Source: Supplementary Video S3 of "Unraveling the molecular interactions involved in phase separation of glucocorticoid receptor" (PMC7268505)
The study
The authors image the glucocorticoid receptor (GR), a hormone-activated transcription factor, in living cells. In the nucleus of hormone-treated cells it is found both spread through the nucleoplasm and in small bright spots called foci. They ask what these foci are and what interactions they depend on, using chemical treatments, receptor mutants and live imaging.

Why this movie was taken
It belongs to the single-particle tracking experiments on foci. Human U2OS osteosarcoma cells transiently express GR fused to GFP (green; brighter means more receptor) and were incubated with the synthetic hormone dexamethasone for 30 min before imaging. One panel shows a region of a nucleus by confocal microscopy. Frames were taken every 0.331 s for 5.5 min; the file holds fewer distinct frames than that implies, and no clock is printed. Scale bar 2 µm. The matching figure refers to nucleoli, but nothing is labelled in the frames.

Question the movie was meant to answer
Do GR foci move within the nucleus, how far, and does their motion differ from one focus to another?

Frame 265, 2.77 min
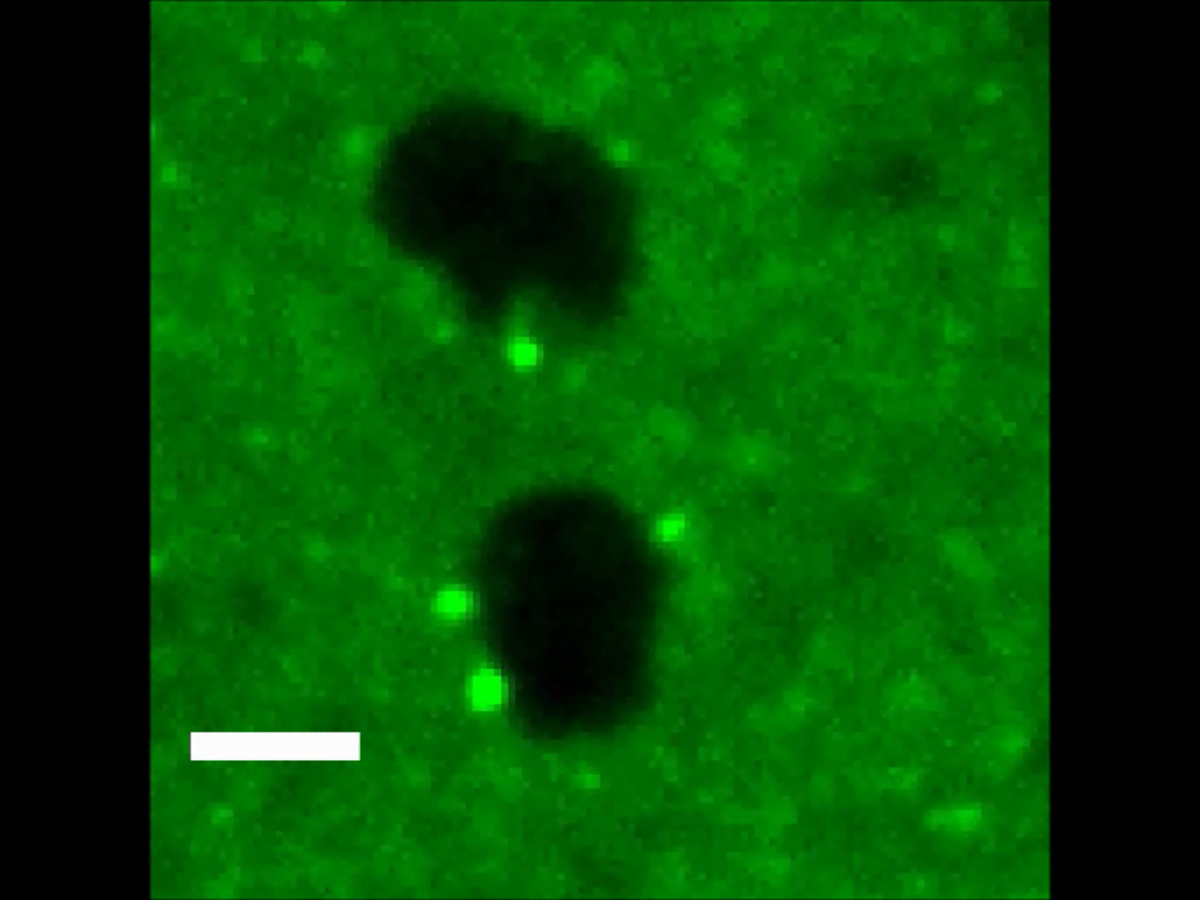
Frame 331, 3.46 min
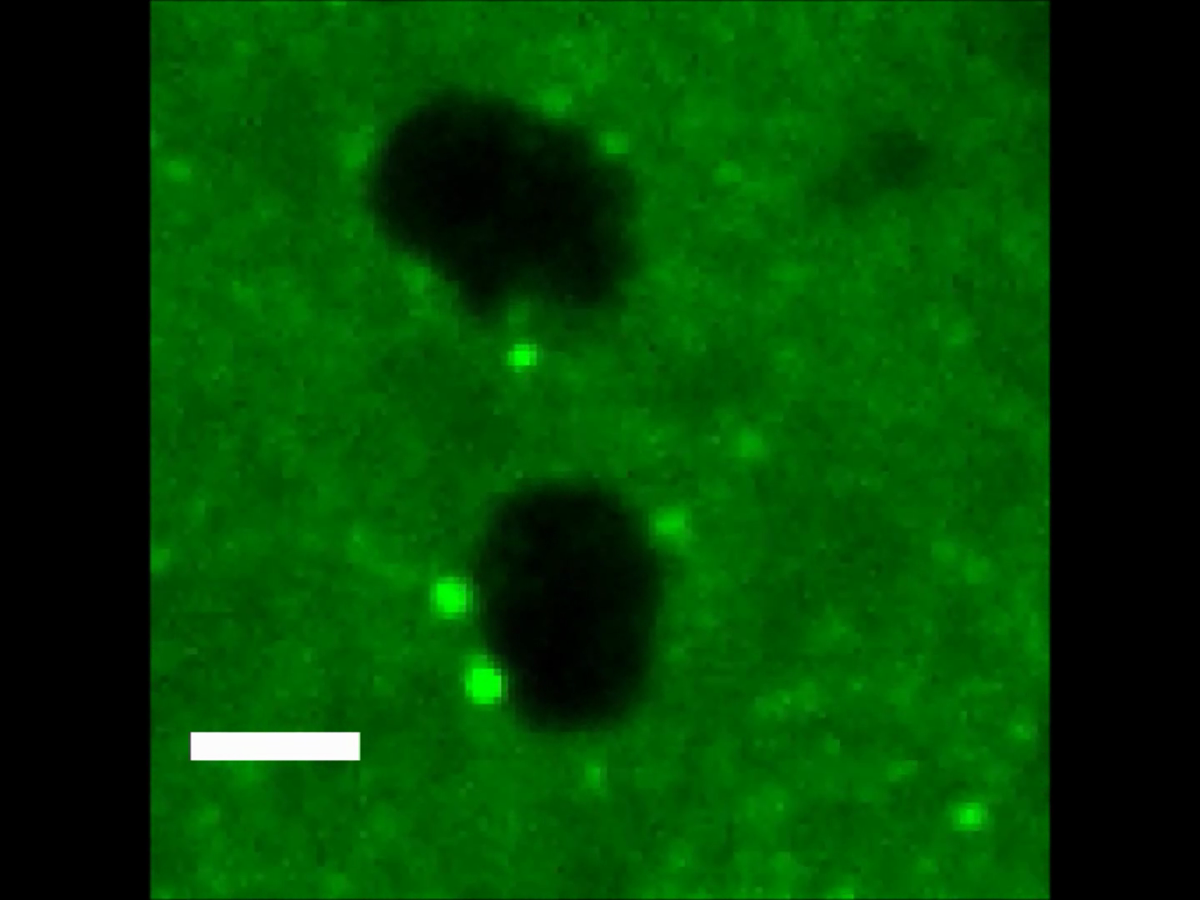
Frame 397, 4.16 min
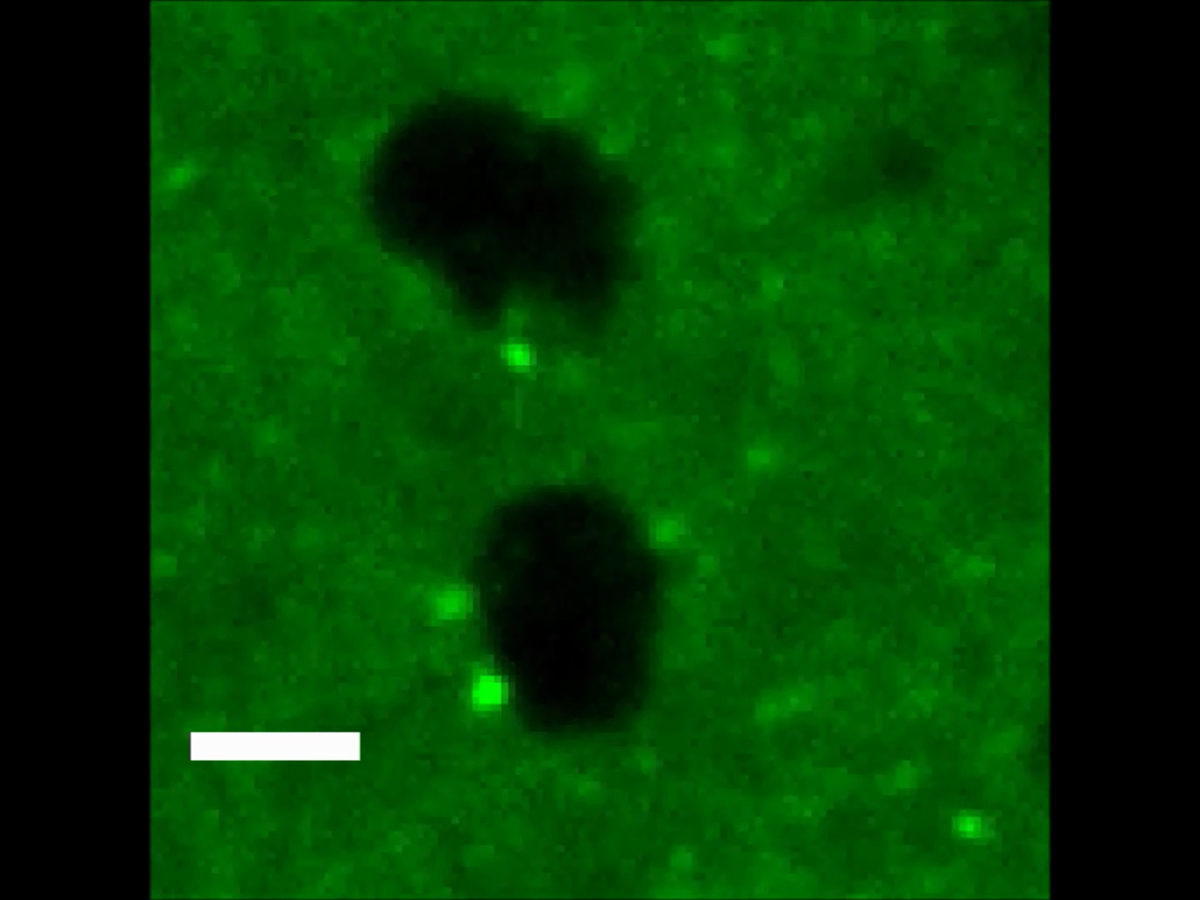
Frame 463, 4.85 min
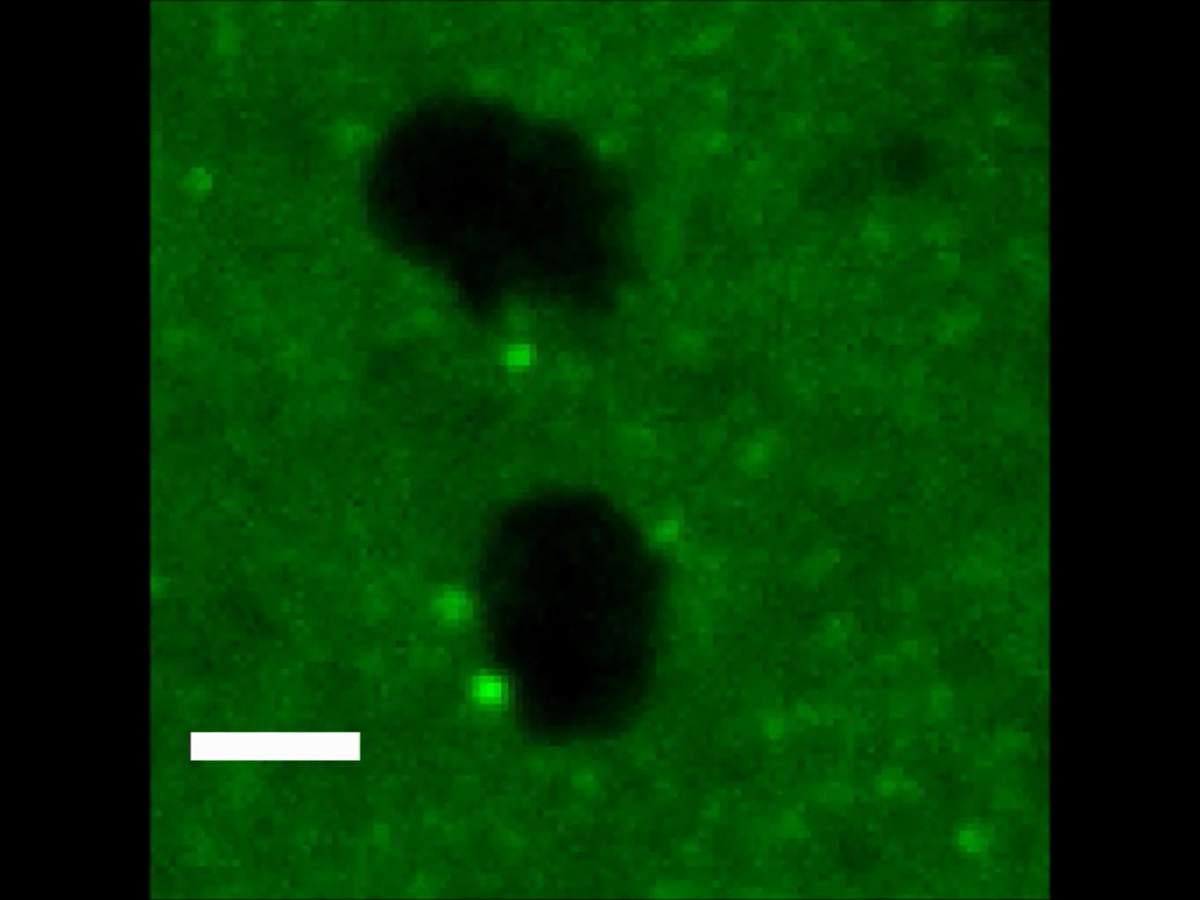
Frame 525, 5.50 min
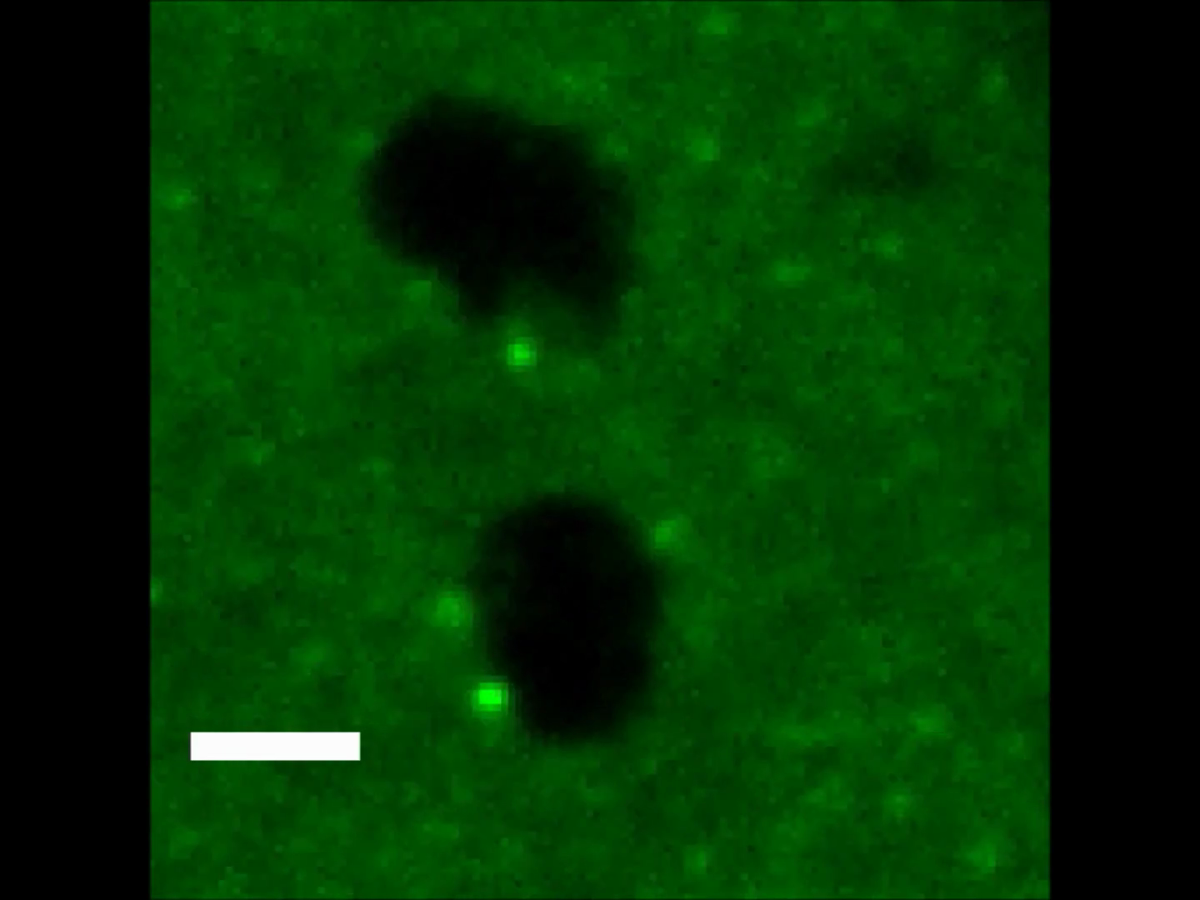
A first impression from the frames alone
A large GR focus loses signal within seconds without moving and stays weak. Frames: this focus falls from at least 2.6 to about 2.1 times the nucleoplasmic signal near 3.8 min, and stays weak to 5.50 min apart from a brief rise near 4.5 min. It keeps its place and its spacing to its partner, and the notch focus does not fall with it. Late in the movie it looks dim and rather diffuse, while the notch focus stays compact. Inference: receptor may have been lost in a sudden step, for example by loss of a scaffold or a rapid shift in exchange, while the site stayed anchored. That would separate what holds a focus in place from what fills it. The main alternative is a local axial displacement of the focus.

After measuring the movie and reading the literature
A receptor spot dims abruptly but stays put
One of five bright spots of the hormone receptor followed in one nucleus twice lost a quarter to a third of its excess light within seconds without moving sideways while its two largest neighbours stayed bright, but a single optical slice cannot tell whether receptor left or the spot slipped out of focus.

The test that would decide this finding, a fast z-stack or a label on the underlying site, cannot be run on a single-plane movie. The best proxy, the width of the spot, came out midway between the two explanations.

What is seen is sound. Two large glucocorticoid receptor foci lie left of the lower nucleolus. The one further from its edge (A) sits at 81-87 grey levels above background through frames 345-361, then reads 63, 54 and 53 in the next three distinct images: a loss of about a third in roughly four seconds. A had by then left the clipped display range, so clipping did not create the step, although it may hide a slow decline before it. The partner B and the notch focus C do not fall, and the nucleoli keep their area. A keeps its place to tens of nanometres.

The account needs one change: A does not simply stay weak. It recovers partly from 4.0 to 4.5 min and falls quickly again. By one rule applied to five bright foci, A has two falls, the smaller focus D two falls and two rises, and B, C and E none. So this is 1 of 3 large foci, in one nucleus. Video S2's focus pair has none. Fainter foci change this much often, in both directions.

Did receptor leave, or did the focus move along the optical axis? For loss: the light does not reappear around the focus, and leaving the plane could take up to half a micron, by the 1 µm axial waist of the same group, in a focus whose sideways excursions are about 20 nm. Against: pure loss predicts a width of 1.81 pixels and defocus 1.99; the measured value is 1.89, and the spot narrows again as it recovers. The width-brightness anticorrelation also appears in C, which does not step, so it is weak evidence. I put loss at about 50% and axial movement at about 45%. Scaffold loss or altered exchange is untested.

The paper does not report it. Both figures of this experiment were opened: Fig. 3a gives motion only, and Fig. S5 takes brightness from the first 50 images. Its washout experiment already argues that sites outlast their contents. The nearest paper opened follows Mastermind hubs that fluctuate and dissolve at a labelled locus. What is left as new is the possibility of seconds-scale switching in one GR focus.

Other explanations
1. Local axial displacement of A, alone or with some loss (about 45%). For: single plane; width rises on the fall and narrows on recovery; recovery then second fall; E's late fade widens strongly (rho = -0.85), showing what looks like a focus leaving the plane here. Against: widening is only about half of the simulated defocus value; A is fixed to tens of nm laterally; nucleolar areas, B (1.1 µm away) and C do not change; A and D are uncorrelated after 3.55 min (r = -0.01), against a shared tilt. Lateral confinement does not prove axial confinement.

2. An unresolved sub-focus leaves or dissolves (about 3%). For: foci are diffraction-limited (Fig. S1), and A looks irregular late. Against: no departing spot seen.

3. Photobleaching (under 1%). Nucleoplasm falls smoothly from 157 to 72; B and C do not step.

4. Clipping, splice or codec artefact (about 1%). Plateau and step are unclipped and neighbours do not step. Clipping does hide earlier slow fading.

5. Whole-field focus drift (under 1%). Nucleolar area, B and C are steady.

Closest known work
Nearest opened: PMC12965292 (opened in passages). Mastermind hubs at a tagged locus fluctuate and dissolve while the locus is followed over minutes; it already separates site from filling, with a locus label. Left as new here: only that one perinucleolar GR focus may do so within seconds (n = 1, axial movement not excluded).

PMC7268505 (source, opened): foci dynamic, chromatin-anchored, reformed at similar places after washout; no spontaneous single-focus intensity step.

PMC5524710 (opened in passages): GR residence times at an array of binding sites and across the nucleus, and GR/NCoA-2 exchange at foci; no abrupt change of one focus's content.

PMC6307861 (opened in passages): Zelda/Bicoid hubs are short-lived, by volumetric imaging; other factors, not long-lived perinucleolar bodies.

PMC9351496 (opened in passages): progesterone receptor condensates, size limited by stochastic unbinding; no single-condensate step in the passages read.

PMC9841400 (opened in passages): androgen receptor foci, FRAP with z-stacks; no step in the passages read.

PMC12393356 (opened in passages): estrogen receptor locus mobility and bursting; nothing matching in the passages read.

PMC4929003 (search abstract only): Pol II clusters lasting about 8 s at a gene locus.

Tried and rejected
A free-background Gaussian fit on aligned patches gave widths above 2 px for A and B because nucleolus and partner leaked in; replaced by a sector-limited background. Tested and rejected: clipping, bleaching, splice, whole-field drift, shared tilt with D. Tested and undecided: loss against defocus by width. An earlier blur comparison was taken as favouring loss; the explicit defocus simulation removes most of that advantage. The first reader's 2.6 is slightly high (maximum core ratio about 2.5), and 'stays weak' needs the recovery and second fall added.

